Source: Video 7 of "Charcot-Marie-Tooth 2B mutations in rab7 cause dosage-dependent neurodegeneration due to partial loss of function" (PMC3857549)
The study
CMT2B is an inherited human neuropathy caused by mutations in rab7, a small GTPase that acts in the maturation of endosomes. The authors use Drosophila sensory and motor neurons to test what the mutant Rab7 proteins do, comparing them with wild-type, GTP-locked (Q67L) and GDP-locked (T22N) Rab7.

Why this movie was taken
It is one of ten live-imaging videos, of five Rab7 variants, each in the eye (photoreceptor cell bodies) and in photoreceptor terminals. This one is the CMT2B variant K157N in the eye. Green is Venus-tagged Rab7-K157N; red is spin-RFP, a lysosomal marker; yellow or orange is where the two overlap. Intact pupal eye-brain complexes were dissected at 20-30% of pupal development and filmed in culture by confocal microscopy (63x), as 3D stacks every 30 s (voxel 0.096 x 0.096 x 0.5 µm). Single panel; no clock or scale bar in the frames shown; total duration not stated.

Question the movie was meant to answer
How is Rab7-K157N distributed in photoreceptor cell bodies, and how do its signal and the lysosomal marker behave relative to each other over time?

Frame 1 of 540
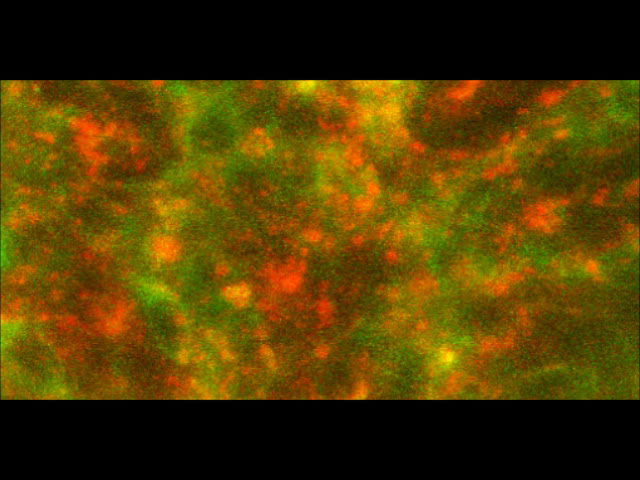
Developing photoreceptors are sorting endocytosed membrane here, and their cell bodies are packed with late endosomes and lysosomes. Normally, Rab7 is loaded with GTP on maturing endosomes and recruits effectors that drive transport and fusion with lysosomes. After GTP hydrolysis, GDI can extract Rab7-GDP into the cytosol for reuse. Spin-RFP marks the degradative end of this route, since Spinster is a late endosomal/lysosomal membrane protein. In biochemical work, CMT2B mutants such as K157N exchange nucleotide abnormally fast. The movie asks whether the mutant protein still reaches these compartments, and whether it stays on them.

At the start, Rab7-K157N appears in two pools. A diffuse Venus signal fills much of the cytoplasm, probably soluble protein plus vesicles too small to resolve. A second pool coincides with discrete spin-RFP compartments, such as the compact cluster near the centre of the close-up, which suggests Rab7-K157N can associate with late endosomal/lysosomal membranes. Loading is uneven: the larger neighbouring spin-RFP mass carries little Venus, perhaps because it is a more mature lysosome, while a few Venus-rich patches show little spin-RFP. Darker, rounded areas may be nuclei. Overlap in such crowded tissue could also come from stacked, separate organelles; shared movement would be stronger evidence.

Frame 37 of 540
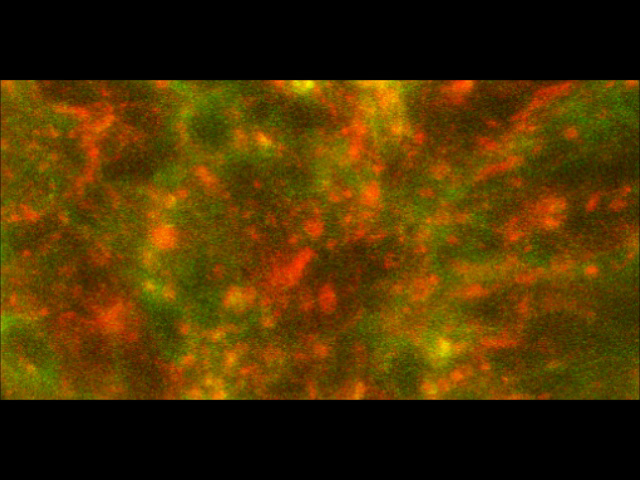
The lysosomal system is reshaping locally while the overall distribution of Rab7-K157N stays much the same. Beside the broad Venus-rich cytoplasm, a large spin-RFP mass briefly extends a projection, then appears as a main body with a smaller neighbour. This could be tubulation and fission, as lysosomes do in other cells, or a separate compartment passing alongside; single views cannot decide. Elsewhere the large, Venus-poor spin-RFP mass draws out into an oblique streak, and one group in the upper left becomes branched, probably as motors pull membranes along microtubules.

The large Venus-poor mass remodels with little resolved Venus, so visible Rab7-K157N enrichment is not needed for remodelling; low levels or endogenous Rab7 may still act there. The double-positive cluster changes shape too. Its spin-RFP part stretches toward the large mass, and a fainter mixed patch develops on that side, while the brightest Venus stays near the original end. Rab7-K157N may therefore be unevenly spread along one organelle, or two compartments may lie together. Venus in the cluster is weaker by the end, perhaps through protein release, bleaching or a focus shift.

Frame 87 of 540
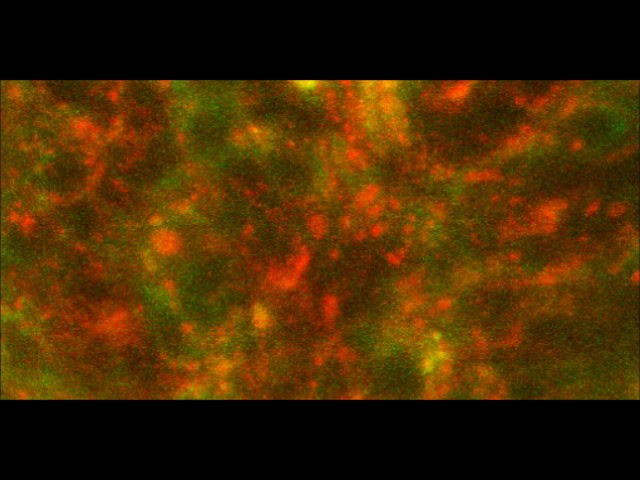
The late endosomal/lysosomal system keeps moving, and the double-positive signal changes place in a way that leaves open whether Rab7-K157N is riding on one organelle. Two mixed patches first lie side by side beside the large Venus-poor lysosome. The original one then fades as its neighbour brightens, and a single compact body with both markers settles below that lysosome. Merging, or replacement of one compartment by another, fits this at least as well as transport of a single organelle. In every arrangement Venus and spin-RFP occur together, which still favours mutant protein on that membrane.

Spin-RFP compartments without resolved Venus enrichment are also mobile. To the right of the large lysosome, puncta line up in an oblique row, give way to a short rod, and are followed by a compact, angular body farther along the same line, at the edge of the Venus-rich cytoplasm. They probably travel along a microtubule and then cluster or fuse, although fusion itself is not resolved. A nearby rod swings toward horizontal and later shortens. Rab7-K157N keeps its diffuse pool, so the mutant still appears divided between cytosol or unresolved vesicles and a subset of lysosomal membranes.

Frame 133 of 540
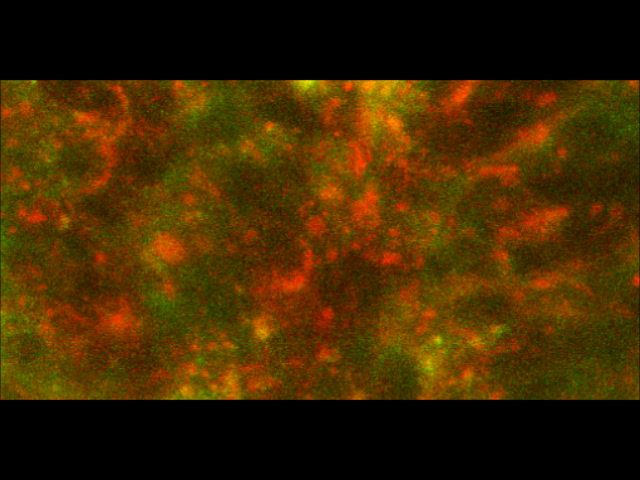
Lysosomal membrane is being drawn into tubules while some Rab7-K157N stays on compartments that hardly move. The clearest remodelling is in the upper left, where a short oblique spin-RFP strand is gradually replaced by a long, curved tubule bordering a dark, rounded area, probably a nucleus. Its slow appearance suggests motors pulling membrane along microtubules, although several aligned lysosomes would look similar. It carries little resolved Venus. The large Venus-poor lysosome also keeps its body while its arm thins and hooks, and the rod to its upper right thickens, then straightens again.

The double-positive body below the large lysosome keeps both markers throughout, supporting prolonged association, although stable overlap cannot exclude exchange of Rab7 molecules. In the lower right, the Venus-rich cluster loosens into smaller foci, some strung outward from it. Close to spin-RFP puncta at the far left, a compact Venus-rich spot appears, brightens until after midway and dims only slightly by the end. It wanders little and gains no clear spin-RFP, so it looks like a tethered vesicle, perhaps an earlier endosome, that sits near lysosomes without visibly merging with them.

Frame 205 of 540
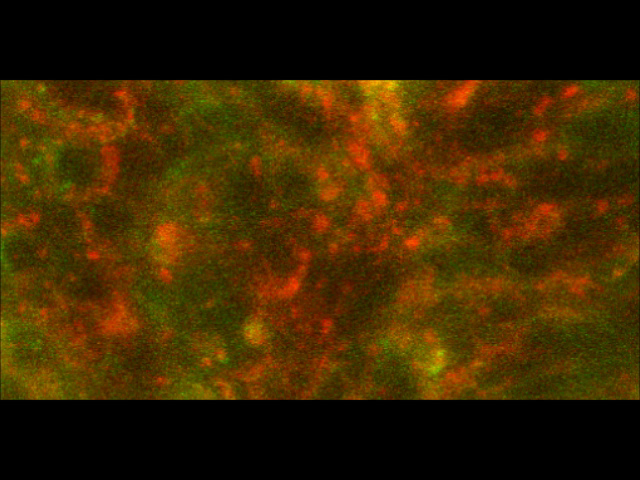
Elongated lysosomal membranes are giving way to shorter pieces, while Rab7-K157N keeps its stable, partial association with the system. In the upper left, the curved spin-RFP tubule beside the probable nucleus persists through most of the interval, then ends as separate upper and lower segments. In the upper right, the long oblique strand thins late and leaves discrete puncta. Fission would explain both, but the strands could also have been aligned lysosomes that dispersed or left the focal plane.

Near the centre, a loose group of spin-RFP puncta gives way to one compact body that creeps toward a neighbouring Venus-rich area. Clustering or fusion, then slow or tethered transport, is likely. It reaches the edge of that area without visibly gaining Venus, so proximity alone does not load it with mutant protein. By contrast, the double-positive body below the large lysosome keeps both markers and looks rounder, while the lower-right Venus-rich foci become fewer. The diffuse Venus pool persists.

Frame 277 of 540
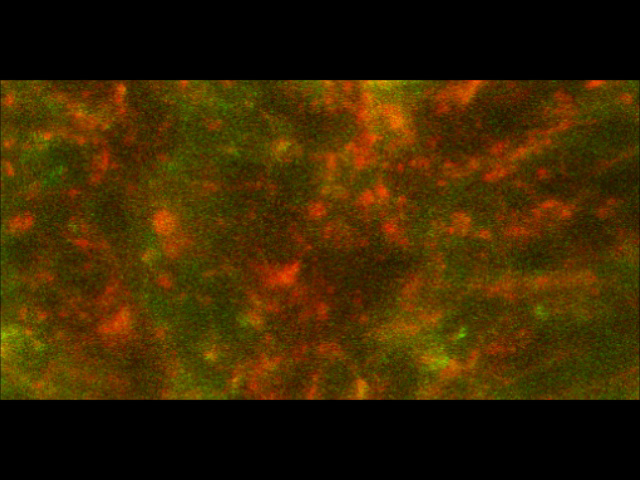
Lysosomal membranes are both contracting and re-extending, and one of the most persistent Rab7-K157N associations weakens. The large Venus-poor lysosome gradually withdraws its hooked arm into a compact wedge, as a tubule might when motor pulling is lost. In the upper right, the oblique strand that had broken into puncta lengthens again along the same line. Recovery along that path favours compartments repeatedly lining up on, or stretching along, a shared microtubule track over permanent fission.

The double-positive body below the large lysosome elongates, then becomes a dim, irregular patch. Both markers fade, so it has probably dispersed or left focus rather than selectively released Rab7. The compact spin-RFP body beside the Venus-rich area shrinks and disappears without resolved Venus gain. Its mixed-signal neighbour creeps away and becomes more distinct, retaining both markers, which modestly supports co-transport. Small Venus-rich foci at lower right remain largely spin-RFP-poor, possibly earlier endosomes.

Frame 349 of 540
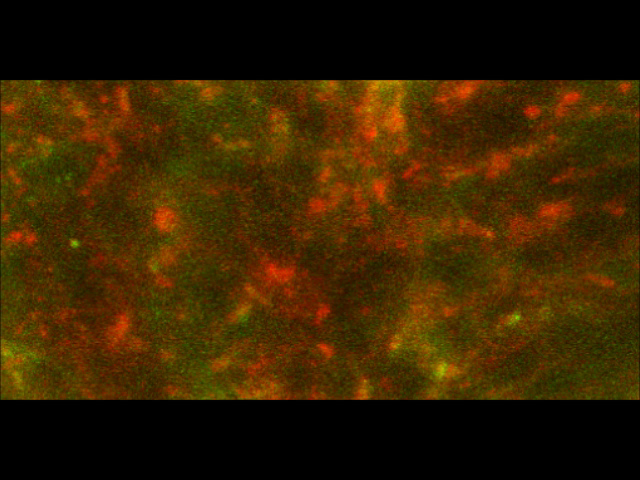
Rab7-K157N now shows that some of it rides on mobile vesicles. At lower right, at least two Venus-rich, spin-RFP-poor foci leave the brighter Venus patch one after the other along the same oblique path. The first is already outside, slips back a little, then advances and fades. The second emerges behind it, pauses, moves outward over about five minutes, briefly stretches and compacts again. A shared path with pauses and a reversal fits membrane-bound carriers on a microtubule track, perhaps earlier endosomes, better than diffusing protein. With 30 s between stacks, exact identities and speeds cannot be followed.

At far left the Venus-rich focus seen intermittently near the same place since about frame 96 becomes bright and continuous, still with little spin-RFP. It may be one tethered vesicle moving in and out of focus, or a site that repeatedly captures vesicles.

Below the large lysosome, mixed signal becomes distinct again as an oblique patch, so the earlier fading need not have been permanent loss of Rab7.

Lysosomal remodelling continues without resolved Venus gain. Right of centre, a rounded spin-RFP body and a neighbouring punctum become joined by a band that then dims, perhaps tubulation or transient clustering.

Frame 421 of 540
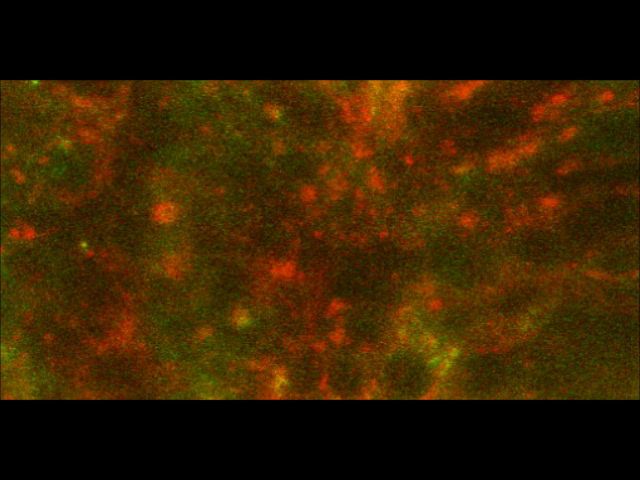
Rab7-K157N is concentrating with spin-RFP in compact bodies that persist, which supports lasting association with late endosomal/lysosomal membrane. Below the large lysosome, the oblique mixed patch quickly rounds into a compact body that keeps both markers and barely moves. Near the top, left of centre, an elongated mixed patch likewise condenses, is brightest after the middle of the interval and then dims in Venus while staying distinct. Near the lower edge of the field, a third mixed body builds up from about frame 390 and becomes one of the brightest double-positive structures. Clustering or homotypic fusion could produce all three, as could tubules retracting or compartments entering the imaged volume. A fainter mixed neighbour to the first body appears, then loses distinct Venus, so not every association lasts.

The remaining Venus-rich carrier at lower right stretches into a diffuse streak and disappears early, without visible capture by a lysosome; dispersal or leaving focus is likely. The far-left Venus focus drifts only slightly and fluctuates, as expected if tethered.

Meanwhile, a spin-RFP body brightens inside the lower-right Venus-rich area yet stays Venus-poor, again showing that proximity does not ensure visible loading.

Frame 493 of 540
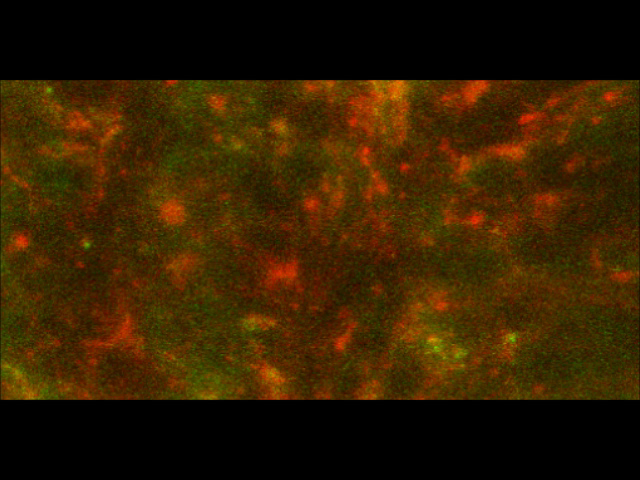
Rab7-K157N stays with lysosomal membrane as that membrane changes shape. Below the large Venus-poor lysosome, the compact double-positive body shifts slightly, then stretches sideways from about midway. It keeps both markers, but by the end Venus is stronger at one end and spin-RFP at the other. This could be uneven Rab7 distribution along one tubulating organelle, or two attached compartments being pulled apart. The mixed bodies near the top and at the lower edge also persist with both markers, so lasting association is not confined to one site.

In the upper right, a mixed patch near the oblique strand fades. A larger body rich in spin-RFP and carrying some Venus then builds up there and finally appears joined to the strand by a thin bridge, consistent with tethering or tubule contact; membrane fusion is not resolved. Just below, another spin-RFP body lengthens, broadens and ends as a compact body with a smaller neighbour, without lasting Venus enrichment.

At lower right, the Venus-rich streak breaks into foci. Beyond it, a diffuse mixed patch briefly shows a Venus spot around midway and late on sharpens into a bright Venus-rich focus beside spin-RFP, perhaps a carrier arriving or mutant protein being recruited. The far-left Venus focus barely moves, which again suggests tethering.

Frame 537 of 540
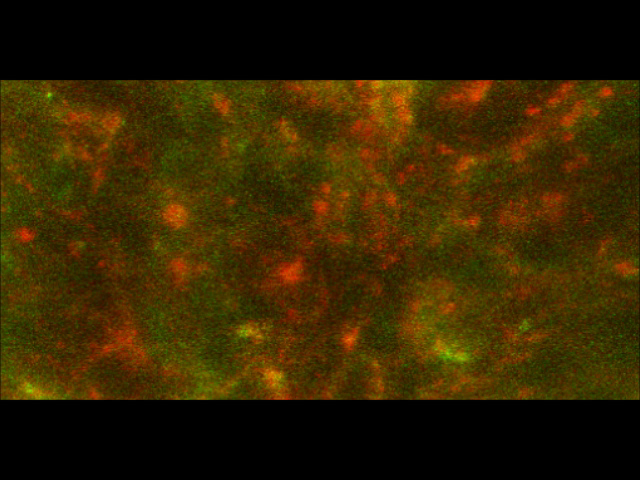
Lysosomal contacts are proving reversible, while Rab7-K157N persists on some membranes and is lost from view on others. In the upper right, the body bridged to the oblique strand separates, briefly lies close again, and outlasts the strand, which fades into scattered puncta. That favours transient tethering or tubule contact over completed fusion. Just below, two spin-RFP bodies trade prominence, then dim, without clear Venus enrichment.

Below the large Venus-poor lysosome, the stretched double-positive body contracts into an irregular patch that keeps both markers, as does the body at the lower edge. Failure to split favours one organelle or firmly attached compartments. The far-left Venus focus disappears late, and the focus beyond the lower-right patch brightens, then fades; release, dispersal or loss of focus could explain either. Foci within that patch gather into a streak with little spin-RFP.

Across about an hour, Rab7-K157N combines a diffuse pool, mobile Venus-rich vesicles and lasting but selective lysosomal association. Wild-type Rab7 in the companion eye movie has little diffuse signal and outlines many large, round vesicles, none of which are resolved here. GDP-locked T22N is similarly diffuse but less enriched at lysosomes. K157N thus looks partly, not wholly, impaired in stable membrane loading, though expression, depth and display may differ.

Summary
Photoreceptors pass endocytosed cargo through late endosomes to lysosomes. Rab7 normally cycles between membrane and cytosol and, when GTP-bound, drives transport and fusion. Here Rab7-K157N occupies a diffuse pool, Venus-rich foci and a subset of spin-RFP compartments. The file repeats 120 distinct stacks; at 30 s each they span about an hour, so 277 is near 30 min.

At frame 1, double-positive clusters sit beside a larger, Venus-poor lysosomal mass. By 87 that mass has extended an arm, and the double-positive signal has passed through two adjacent patches to a compact body below it. By 277 the arm has retracted and the body has stretched and dimmed. It is compact again by 421, stretches by 493 and is an irregular patch at 537. Other mixed bodies condense near the top (by about 361) and at the lower edge (from about 390) and last to the end. Spin-RFP strands and clusters break up and re-form, probably along microtubules. Venus-rich, spin-RFP-poor foci leave the lower-right patch in succession (277–349). Spin-RFP dims steadily; Venus dims over the first 150 frames, then fluctuates, so decline of the diffuse pool cannot be read as membrane recruitment.

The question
The movie answers it partly. Rab7-K157N is diffuse, enriched in some spin-RFP-poor foci, and on some but not all spin-RFP compartments. Several mixed bodies change shape with both markers together, supporting membrane association. Spatial correlation of the markers rises modestly (about 0.38 to 0.46), and Venus enrichment at the brightest spin-RFP spots rises by about half, mostly after frame 325; real concentration, bleaching of the diffuse pool or changed focus could explain this. Many spin-RFP compartments never gain resolved Venus.

The companion eye movies add context. Wild-type and GTP-locked Rab7 outline many large, round vesicles; K157N outlines none that can be resolved. Its Venus contrast relative to spin-RFP (about 0.6) is close to GDP-locked T22N (0.55) and below wild type (0.9), yet its enrichment at lysosomes exceeds T22N's. V162M, another CMT2B mutant, overlaps more strongly with spin-RFP. This fits partial retention of function, as a commentary on the study describes (PMC3859177); other work stresses excess GTP-bound protein (PMC5343860). One movie per variant, with unknown expression, depth and display, cannot decide. Fusion and nucleotide state are not seen.

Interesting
1. Neighbouring lysosomes differ persistently in Rab7-K157N. The large mass stays Venus-poor near a double-positive body (1–537). They may differ in maturity, or in Rab7 GEF, GAP or effector content. I am fairly confident of the difference, not its cause. Imaging acidity and cathepsin activity, and comparing endogenous Rab7, would test this.

2. Some Venus-rich foci carry little spin-RFP. At lower right, successive foci use one path; at far left, one recurs near the same spot from about 96, is nearly continuous from 298 to 514, then fades. They could be earlier endosomes switching between transport and tethering. Confidence is moderate for vesicles, low for identity. Rab5 co-labelling, faster volumetric tracking and microtubule disruption would help.

3. The upper-right spin-RFP strand breaks up and re-forms along the same line (205–421), then disperses by 537. Lysosomes may share a stable track with reversible contacts. Confidence is moderate for alignment, low for tubulation. Microtubule co-imaging, motor knockdown and photoactivated lysosomal membrane protein would separate shared tracks from continuous tubules.

